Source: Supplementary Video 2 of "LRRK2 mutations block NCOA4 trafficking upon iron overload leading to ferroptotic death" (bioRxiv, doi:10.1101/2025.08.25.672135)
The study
The authors use RAW264.7 mouse macrophages, wild type or CRISPR knock-in for the homozygous Parkinson's mutation LRRK2 G2019S, and test how the mutation affects iron handling, including the fate of NCOA4, the adaptor protein for autophagy of the iron store ferritin.

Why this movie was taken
It follows NCOA4 foci and lysosomes live under iron overload; a companion movie shows wild-type cells. Here, LRRK2 G2019S cells stably expressing mCherry-NCOA4 were given 100 µM ferrous ammonium sulfate (FAS, an iron source) for 48 h. LysoTracker Green marks acidic late endosomes and lysosomes (green); mCherry-NCOA4 is presumably the magenta signal. Single merged panel, a very small crop (55 by 61 pixels), spinning-disk confocal, 100x objective. Stated timing is both channels every 2 s for 5 min, but the file has 181 frames, so the total duration is unsure. No clock is visible. A scale bar is at lower right; its length is not stated for the movie (the matching figure uses 1 µm for insets).

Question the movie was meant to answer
How do NCOA4 foci behave over time, and what is their spatial relation to lysosomes, in iron-loaded mutant cells?

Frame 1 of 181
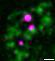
This crop shows part of the cytoplasm of an LRRK2 G2019S macrophage, where iron storage meets the degradative system. NCOA4 binds ferritin and, when cells need iron, carries it to lysosomes, where ferritin breakdown releases the metal. In other cells, iron plenty promotes NCOA4's ubiquitination by HERC2 and its proteasomal turnover, but prolonged loading can gather NCOA4 with ferritin into condensates that autophagy later delivers to lysosomes. G2019S raises LRRK2 kinase activity toward Rab GTPases that control lysosome traffic, so the movie probes whether that delivery proceeds in the mutant.

After 48 h of iron, NCOA4 is concentrated in three compact, rounded foci of unequal size, plus a much fainter spot, with little diffuse signal between them. Their shape fits condensates, though a still frame cannot show liquid behaviour or exclude NCOA4 packed inside a vesicle. Acidic compartments surround them as scattered puncta and hazier clusters. The middle focus abuts one at its edge, while the largest and the lower focus have no clear LysoTracker overlap. Because mCherry tolerates acid, NCOA4 already inside lysosomes should still show, so these foci probably sit mostly outside acidic lumens, unless their host compartments have lost acidity. Contact at this resolution does not establish docking or fusion.

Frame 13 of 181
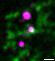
The middle NCOA4 focus keeps company with an acidic compartment, while the other two foci stay apart from the lysosomal system. It first dims by about a third and recovers within about five frames, so a focus here can lose and regain brightness without being consumed, most simply by moving in depth. LysoTracker signal stays against the same side of it. It overlaps the focus strongly midway, retreats to its edge, then returns and nearly coincides with the NCOA4 centre, most intensely now. Such reversible overlap fits a tethered or closely apposed lysosome shifting around the focus, including above or below it, better than completed delivery. Repeated contact or early engulfment by the lysosome remains possible, and motion between channel exposures could add to the apparent overlap.

The largest and lower foci remain compact, rounded and free of clear LysoTracker signal, drifting only slightly while the surrounding acidic compartments regroup from frame to frame. Lysosomes are therefore mobile nearby, so simple distance probably does not explain the lack of uptake, though this short interval cannot show a G2019S block. The fainter spot noted earlier did not persist and may have been noise.

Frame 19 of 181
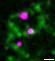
The middle NCOA4 focus separates again from most of the overlapping acidic signal without losing its partner. LysoTracker overlap stays strong for the first few frames, then draws off to the same flank as before, leaving a compact NCOA4 spot with an acidic cap. This weakens the possibility of engulfment underway at the last note and favours a lysosome held against the focus, perhaps by tethering or crowding, and tilting around it.

The lower focus now touches an acidic compartment at its edge, a new contact seen clearly only in the latest frame, so it may be a chance encounter. The largest focus nears an acidic strand but keeps its size and shows no clear overlap. All three foci drift broadly the same way by unequal amounts, suggesting shared cytoplasmic movement plus local jostling. Nearby, acidic signal lines up into an elongated band, either a tubular lysosome, common in macrophages, or a row of unresolved vesicles.

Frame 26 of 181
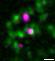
The lower NCOA4 focus keeps its acidic neighbour through nearly the whole interval, so its new contact looks less like a chance encounter than I suggested. LysoTracker signal shifts around its flank and partly overlaps it at times, then lies beside it as the focus abruptly dims and shrinks in the latest frame. A drop between successive frames is too sudden for digestion, and acid should not quench mCherry, so the focus has probably moved out of the focal plane. Only its later brightness can settle this.

The middle focus retains its acidic cap on the same flank, with no progression to full overlap, strengthening the case for a stable attachment. The largest focus narrows slightly, which could reflect deformation or a change in focus. An acidic compartment brightens beside it but stays separated by a gap. The elongated acidic band condenses into a compact punctum, consistent with a tubule shortening or separate vesicles regrouping.

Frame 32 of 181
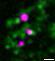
The lower NCOA4 focus was not being digested: it brightens from its dim state within about three frames and regains its compact shape. That supports movement out of the focal plane and back, since rebuilding a degraded focus so quickly is implausible. Its acidic neighbour overlaps it briefly, then separates, and the surrounding LysoTracker signal becomes diffuse, so this contact looks transient after all.

The middle focus keeps its lysosomal partner on the same flank. Overlap rises and then eases, leaving NCOA4 stretched away from the acidic side, again without completed engulfment. The largest focus has returned from narrow to round, through refocusing or shape relaxation. An acidic compartment slides along its flank and comes close to touching, with no clear overlap.

The compact acidic punctum between the middle and lower foci dims and spreads, looks ring-like for one frame, then breaks into weaker patches. Vesicles dispersing or leaving focus probably explain this; swelling or acidity loss is possible but unproven.

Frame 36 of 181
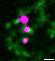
The three NCOA4 foci draw closer together without fusing, and the lower one makes its most complete overlap yet with an acidic compartment. It moves toward the middle focus while an acidic body in the gap between them closes in on it. LysoTracker signal reaches one side of the focus first, then coincides with most of it as the separate acidic body disappears from the gap. Entry into a lysosome is possible, but so is a lysosome lying just above or below; the middle focus showed similar overlap that reversed. Whether the two now travel together will help separate these.

The largest focus gains a short NCOA4 extension toward the acidic compartment on its flank, and their signals now meet at its tip, its first clear contact. This could be deformation of a soft condensate, or a smaller NCOA4 body arriving alongside. The middle focus carries its acidic partner on the same flank as it shifts toward the largest, further supporting attachment.

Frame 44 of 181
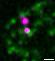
The lower NCOA4 focus and its acidic partner fade almost together, so they may have left the focal plane as a pair. Their overlap strengthens for one more frame, then both signals fall over the next two frames. A faint NCOA4 blur outlasts visible LysoTracker by about two frames before it too is gone. Loss within seconds is much faster than expected for breakdown of a dense ferritin-NCOA4 body, and this focus dimmed and recovered earlier, so movement in depth remains the best explanation. Near-simultaneous fading is what a docked lysosome, or one that had taken the focus in, would show, while the lingering NCOA4 without LysoTracker argues mildly against it. Uptake is neither shown nor excluded.

The largest and middle foci come close enough for their NCOA4 signals to touch, then separate as distinct bodies, so contact alone does not make them coalesce. The largest also loses its flank contact as the acidic compartment rounds up and moves away; its extension fades and it looks smaller, perhaps through defocus. The middle focus keeps its acidic partner on roughly the same flank despite fluctuating overlap, still the most durable association here.

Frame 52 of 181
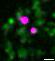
The middle NCOA4 focus breaks from its slow drift and moves abruptly away from the largest focus. The two stay side by side for most of the interval, their NCOA4 signals nearly bridging, until the middle one shifts by rather more than its own diameter between the last two frames. The largest and the acidic compartments barely move, so this is not whole-cell or stage drift, and the clean separation argues again that contact does not readily fuse these bodies. The focus moves partly toward the flank where its acidic partner sat, but that partner is no longer distinct and only weak LysoTracker signal lies on one side of the focus. A motor-driven lysosome could have pulled it, but release from crowding or a chance jump is also possible, and with nothing seen between the two positions a different body coming into focus cannot be fully excluded.

The largest focus regains size and brightness, probably by refocusing, and meets hazy acidic signal on one flank while the rounded compartment stays detached. The lower focus does not return, so its fate remains open: prolonged defocus is likely, but its loss is not yet explained.

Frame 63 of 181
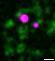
The jump of the middle NCOA4 focus overshoots and recoils. It travels outward by roughly another two-thirds of its diameter in one frame, springs most of that distance back in the next, then settles into a slow drift. Recoil fits an elastic tether or a crowded, springy cytoplasm better than steady motor-driven towing, and almost no LysoTracker lies on the focus while it moves. Acidic signal later touches its far side and leaves again, and the focus ends smaller and dimmer, probably partly through defocus, with a small acidic punctum close to its opposite side. Its earlier partner therefore looks less permanently attached than I proposed.

The largest NCOA4 focus briefly becomes teardrop-shaped and then rounds up, the best sign yet that these bodies can be soft. A small NCOA4 lobe, partly overlapping LysoTracker, stands out on one flank, joins the main body in a tapered outline, and is gone within about two frames. Surface tension drawing an extension back into a liquid-like condensate would do this, as would fusion with a smaller NCOA4 body. However, a separate vesicle crossing the focus or leaving the plane could look the same, and the focus shows no lasting growth. Acidic signal then curves along its edge without covering it, suggesting apposed lysosomes rather than uptake. The lower focus remains absent.

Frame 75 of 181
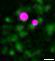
The two remaining NCOA4 foci persist as separate, rounded bodies while acidic compartments keep touching them without visibly consuming them. The middle focus regains size and brightness over this interval, so its earlier shrinkage was probably defocus rather than loss of NCOA4. LysoTracker repeatedly overlaps the side facing away from the largest focus, appearing at times as a separate punctum just beneath it, and a second acidic body approaches its opposite flank. By the end it sits between two acidic neighbours. This fits recurrent contact by small lysosomes, whether tethered or simply crowded there, better than progressive engulfment.

The largest focus stays nearly round and steady, with hazy acidic signal along one edge but no sustained overlap. The rounded compartment that left its flank brightens, then abruptly becomes smaller and dimmer, probably by moving out of focus, though lost acidity is possible. The lower focus is still absent. Persistence without uptake is consistent with slow delivery, but does not show that G2019S causes it.

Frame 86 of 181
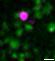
The middle NCOA4 focus drops out of view within a few frames, leaving the largest as the only bright one. Still compact while an acidic compartment touches its edge, it then dims sharply, blurs into a faint broad patch, almost vanishes, and is faintly visible again at the end. Blurring in place with a weak return suggests movement out of the focal plane, as the lower focus did earlier. The largest focus stays bright, so bleaching or a focus shift of the whole field is unlikely. Rapid dissolution of a condensate is possible but unproven.

Digestion gains little support: LysoTracker never covers the fading NCOA4, and the neighbouring acidic compartment grows brighter and more compact without gaining clear mCherry signal. That compartment stays in view as NCOA4 leaves, which further weakens my idea of a stable tether.

The largest focus narrows briefly and re-rounds, with acidic signal only along its edge, so it still shows no uptake.

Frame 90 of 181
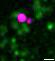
The middle NCOA4 focus comes back, so its fading was very probably a trip out of the focal plane rather than dissolution or digestion. A faint NCOA4 patch lingers beside the largest focus for several frames, then sharpens into a bright, compact body in the latest one. Refilling a dissolved condensate or resynthesising degraded NCOA4 that fast is implausible. Its position matches the patch, though a different small body arriving there cannot be excluded. It is still smaller than before, probably because it is only partly back in focus, and it lies almost against the largest focus without merging.

LysoTracker does not cover the returning NCOA4, so there is no sign that it came back inside an acidic lumen. The acidic compartment below it instead spreads into an elongated shape reaching the edge of the largest focus, either by tubulating or by lying beside another vesicle. The largest stays round and bright, with acidic signal only along its margin: contact again, without visible uptake.

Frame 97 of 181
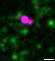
The two remaining NCOA4 foci come into their closest contact so far, which could be the start of coalescence but is not yet fusion. The middle focus first brightens and rounds up over a few frames, supporting its return into the focal plane. It then stays a near-constant distance from the largest until the last frames, when the largest shifts toward it and the gap between them becomes a broad NCOA4 junction. Liquid-like condensates would next relax into one larger sphere, whereas bodies that are gel-like, membrane-bound or merely overlapping in depth would keep two lobes or part again, as this pair has before.

Below them, the acidic compartments form a loose arc, then gather into a compact patch that separates from the largest focus, so that contact was transient. Faint LysoTracker signal persists on the largest's opposite flank and appears at the middle focus's outer edge as that focus dims slightly. Neither is covered, so lysosomal uptake remains unsupported.

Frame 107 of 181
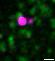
The two NCOA4 foci do not complete the coalescence I raised last time. Their broad junction opens into a clear gap within about two frames, then narrow NCOA4 bridges form and weaken again. Meanwhile the middle focus shifts from one side of the junction toward the other and partly back. Two low-viscosity droplets sharing a real neck would be expected to round up together, so these bodies are more likely gel-like, membrane-bound, or merely close enough for their blurred signals to overlap. Staying side by side suggests a loose tether or shared confinement.

The middle focus fades, partly recovers, then ends dim. That reversal fits movement in depth better than steady loss of NCOA4 into the largest focus, which shows no clear growth.

LysoTracker persists against the same flank of the largest focus and forms a brighter cap by the end, making this the steadier lysosomal association now. The acidic compartment below it compacts and spreads again. Neither covers the NCOA4 core, so apposition still has not become visible uptake.

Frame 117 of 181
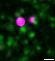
The middle NCOA4 focus pulls away from the largest and picks up an acidic neighbour on its outer side, so any tether between the two foci must be loose. Their last bridge opens into a clear gap that widens as the middle focus flickers in brightness, probably from movement in depth. An acidic punctum touches its outer edge early and becomes indistinct. LysoTracker then returns on that side while NCOA4 is dim, and still overlaps the outer half as NCOA4 brightens again. A lysosome drawing the focus outward is possible, but similar half-overlaps have reversed before, so this is not yet uptake.

The largest focus changes lysosomal contacts while staying round and bright. The diffuse acidic patch below it resolves into two puncta, and the nearer one brightens against its edge, through refocusing, compaction or vesicle gathering. Meanwhile the cap I called its steadier association weakens and draws away, so that contact was also temporary. NCOA4 bodies thus keep exchanging lysosomal neighbours without visible delivery.

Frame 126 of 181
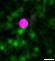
The largest NCOA4 focus keeps one acidic compartment against its lower edge throughout the interval, yet still shows no sign of being taken up. That compartment first brightens and compacts, then nearly fades, with a thin rim of overlap left on the NCOA4 edge, and reappears within a few frames. Recovery that quick suggests it moved in depth or slipped partly beneath the focus, rather than lasting acidity loss. As the focus drifts, its neighbour swings from one side of its lower edge to the other, which fits a loose contact that can slide or roll. The focus stays round, bright and much the same size, so neither engulfment nor NCOA4 loss is evident.

The middle focus flickers and then fades to a faint haze. This time the LysoTracker signal on its outer half fades with it, so the two may have left the focal plane together. That differs from this focus's own earlier disappearance but resembles the loss of the lower focus. Uptake before the fade remains possible, but digestion this fast is unlikely.

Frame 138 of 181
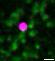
The largest NCOA4 focus loses its compact lysosomal neighbour below, yet stays round and bright and becomes only slightly smaller. The acidic compartment is first compact and bright, with a narrow gap opening at the NCOA4 edge. It then stretches back toward the focus, turns hazy and fades to a weak streak over the next few frames. Tubulation, dispersal of clustered vesicles or movement in depth could explain this; lasting loss of acidity is unproven. In the last three frames the focus starts to take LysoTracker signal on its lower half but not its upper, so some acidic material may have come to lie against or beneath it rather than leaving. The NCOA4 core remains uncovered, so this is not uptake.

The focus begins a steady move toward the acidic clusters below it, and a small acidic punctum appears beside its flank and brightens, still separated by a thin gap. The middle focus shows a last faint haze in the first frames and is then absent. The punctum appears nearly a focus diameter from where that haze was and carries at most a trace of mCherry, too little to identify it as a lysosome holding that NCOA4. Uptake or defocus therefore remains unresolved.

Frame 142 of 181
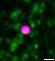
The largest NCOA4 focus travels as an intact body through the lysosomal network, in a sustained run rather than a drift that wanders. After hardly moving in the first frame, it advances by about one-seventh of its diameter per frame in nearly one direction, continuing the move that began in the last interval. The flank punctum stays where it was and is left behind on the upper side, so this is not whole-cell drift, and any tether between the two must be loose or absent. A lysosome or motor pulling the focus, or local cytoplasmic flow, could do this, and so brief a run cannot separate them.

The weak acidic streak below gathers into a brighter, compact body just as the focus approaches, then stretches and weakens again, so lasting acidity loss now looks unlikely. LysoTracker signal on the lower NCOA4 half strengthens and moves along with the focus, while the upper half stays clear. A lysosome carried against or partly beneath the focus would give this one-sided overlap. The focus stays round, bright and similar in size, without evident uptake. The middle focus has not returned.

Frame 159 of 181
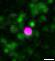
The largest NCOA4 focus holds a one-sided lysosomal overlap while trading other close contacts, and is still not taken up. LysoTracker lies on its lower half in every frame of this interval, the longest unbroken association here. A lysosome attached there, or lying partly beneath the focus, would explain it; the upper half stays clear, so engulfment is at most partial.

The small acidic punctum on the upper flank brightens, moves against the focus and touches it, then sits across a narrow gap. Staying beside a drifting focus fits a loose tether or shared crowding. Its brightening could mean refocusing or greater acidity, but it gains no lasting mCherry, so transfer of NCOA4 into it is unsupported. During that contact a faint NCOA4 haze appears on the punctum's far side and soon fades. This may be the missing middle focus grazing the focal plane, or simply noise.

Below, the acidic streak breaks up while another acidic patch gathers along the lower NCOA4 edge, then shifts to one side. The focus looks slightly smaller but stays round and bright, a change well within earlier focus-related variation.

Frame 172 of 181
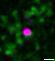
The largest NCOA4 focus undergoes its deepest lysosomal overlap and emerges intact, though smaller than before. LysoTracker spreads from the lower half further over the body while NCOA4 dims and its area falls by about a third. Within a few frames the overlap draws back to the lower side, where it persists, and NCOA4 recovers part of its size. Such quick, partial recovery argues against digestion and fits a lysosome slipping further beneath the focus, or defocus, but a small loss of NCOA4 cannot be excluded.

The small punctum on its upper flank dims and disappears without visibly transferring signal to the focus, so the loose tether I raised for it loses support. A trace of mCherry near its former place is too weak to identify as the missing middle focus.

Lysosomal traffic continues nearby: one acidic punctum seems to travel past the focus toward the cluster beyond it, probably by motor transport, while the lower flanking patch extends into a band. Lysosomes here can still move, so the lack of visible uptake is not explained by general immobility.

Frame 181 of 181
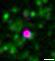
The largest NCOA4 focus ends the movie intact, round and bright, with a lysosomal overlap still confined to one side. LysoTracker stays on its lower flank, on the side away from the acidic band, continuing the one-sided association that began as the focus started to move. This fits an apposed lysosome, or one partly beneath the focus. Its upper part is never covered, so completed uptake remains unsupported. The focus fluctuates around the reduced size reached in the last interval, close to its size at the start but smaller than at mid-movie, through defocus, bleaching or some loss of NCOA4.

The surrounding lysosomes keep remodelling. The neighbouring band breaks into puncta, the cluster beyond it resolves into smaller bodies, and a more distant compartment flickers but ends brighter, probably through movement in depth.

The middle and lower foci never return, so their fates stay unresolved. Overall, this iron-loaded G2019S cell shows a long-lived NCOA4 body that repeatedly meets small, mobile lysosomes without completed delivery. That fits impaired or simply slow uptake; attributing it to LRRK2 needs the wild-type comparison and many more foci.

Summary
NCOA4 binds ferritin and can deliver it to lysosomes, where ferritin breakdown releases iron. After 48 h of iron loading, this G2019S macrophage holds NCOA4 in three compact bodies among small, mobile acidic compartments. Events are given by frame because the interval is uncertain: 181 frames last 6 min at the stated 2 s, but about 3 min if this movie shares the 1 s per frame shown by the clock in the companion wild-type movie.

The lower body overlaps LysoTracker most fully at frames 36–37, then both signals fade almost together and the body is gone by frame 42. The middle body jumps outward at 51–53 and recoils, fades at 80–83 and returns by 90, probably after leaving the focal plane. It then presses against the largest at 97 but does not fuse, and fades for good between 120 and 128.

The largest body deforms briefly (52–59), widens slightly to mid-movie, then runs about one diameter toward acidic clusters (134–144). From frame 136 to the end LysoTracker lies over its lower side in every frame, while it narrows by nearly a fifth from its widest. It ends round, bright and close to its starting size. Sudden losses of the smaller bodies fit movement in depth better than digestion, although neither final loss is explained.

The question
Partly answered. The largest NCOA4 focus persists throughout. Lysosomes come and go at its margin until about frame 135; afterwards one side stays overlapped (136–181), most deeply at 168–170, without the whole body being covered. The middle focus makes recurrent, reversible contacts (1–86, 107–126), with nearly complete overlap at 12–16, and touches the largest without merging (97–107). No completed delivery is shown, which agrees with the authors' description of foci that are not internalised, but lysosomal contact is frequent here, and uptake of the two lost foci cannot be excluded.

The companion wild-type movie looks different: NCOA4 foci sit on and appear within one enlarged acidic compartment about twice as wide as the widest acidic cluster here. This crop contains no such host, so the two movies may differ in lysosome size as well as in uptake. A single plane cannot separate docking or entry from overlap in depth, NCOA4 is clipped in brightness so slow loss could be hidden, and LysoTracker misses non-acidic compartments. One crop per genotype cannot attribute persistence to G2019S.

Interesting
First, touching NCOA4 bodies stay separate (36–52, 97–117), although the largest can look soft (52–59). In HeLa cells, ferritin condensates coalesce, yet recover only about 20% within 10 min of bleaching (PMC9452830), and iron-induced NCOA4 condensates are detergent-insoluble (PMC10196804). Slow, gel-like material would therefore suit; a coat or membrane could also prevent fusion. Non-fusion is fairly clear; the cause is not. FRAP and correlative electron microscopy would test this.

Second, lysosomes repeatedly contact NCOA4 without completing delivery, and one side of the largest body stays overlapped for 46 frames. If these contacts are real, the limiting step may follow the encounter: autophagosome formation, or direct capture by the lysosomal membrane, perhaps limited by lysosomes no larger than their cargo. In HeLa cells TAX1BP1 is needed for condensates to enter autophagosomes and endosomes (PMC9452830). Confidence is low to moderate, since crowding could produce the same pattern. Fast volumetric imaging with LC3, TAX1BP1 and a lysosomal membrane marker, randomised positions, and LRRK2 inhibition would help.

Third, the two smaller bodies disappear while the largest stays, each final fade accompanied by overlapping LysoTracker. Small bodies might be carried off with, or taken up by, a lysosome, or size might simply limit movement in depth. Confidence is low with three foci, and defocus is the simplest explanation. Tracking many foci in three dimensions, with and without lysosomal inhibition, would distinguish these.

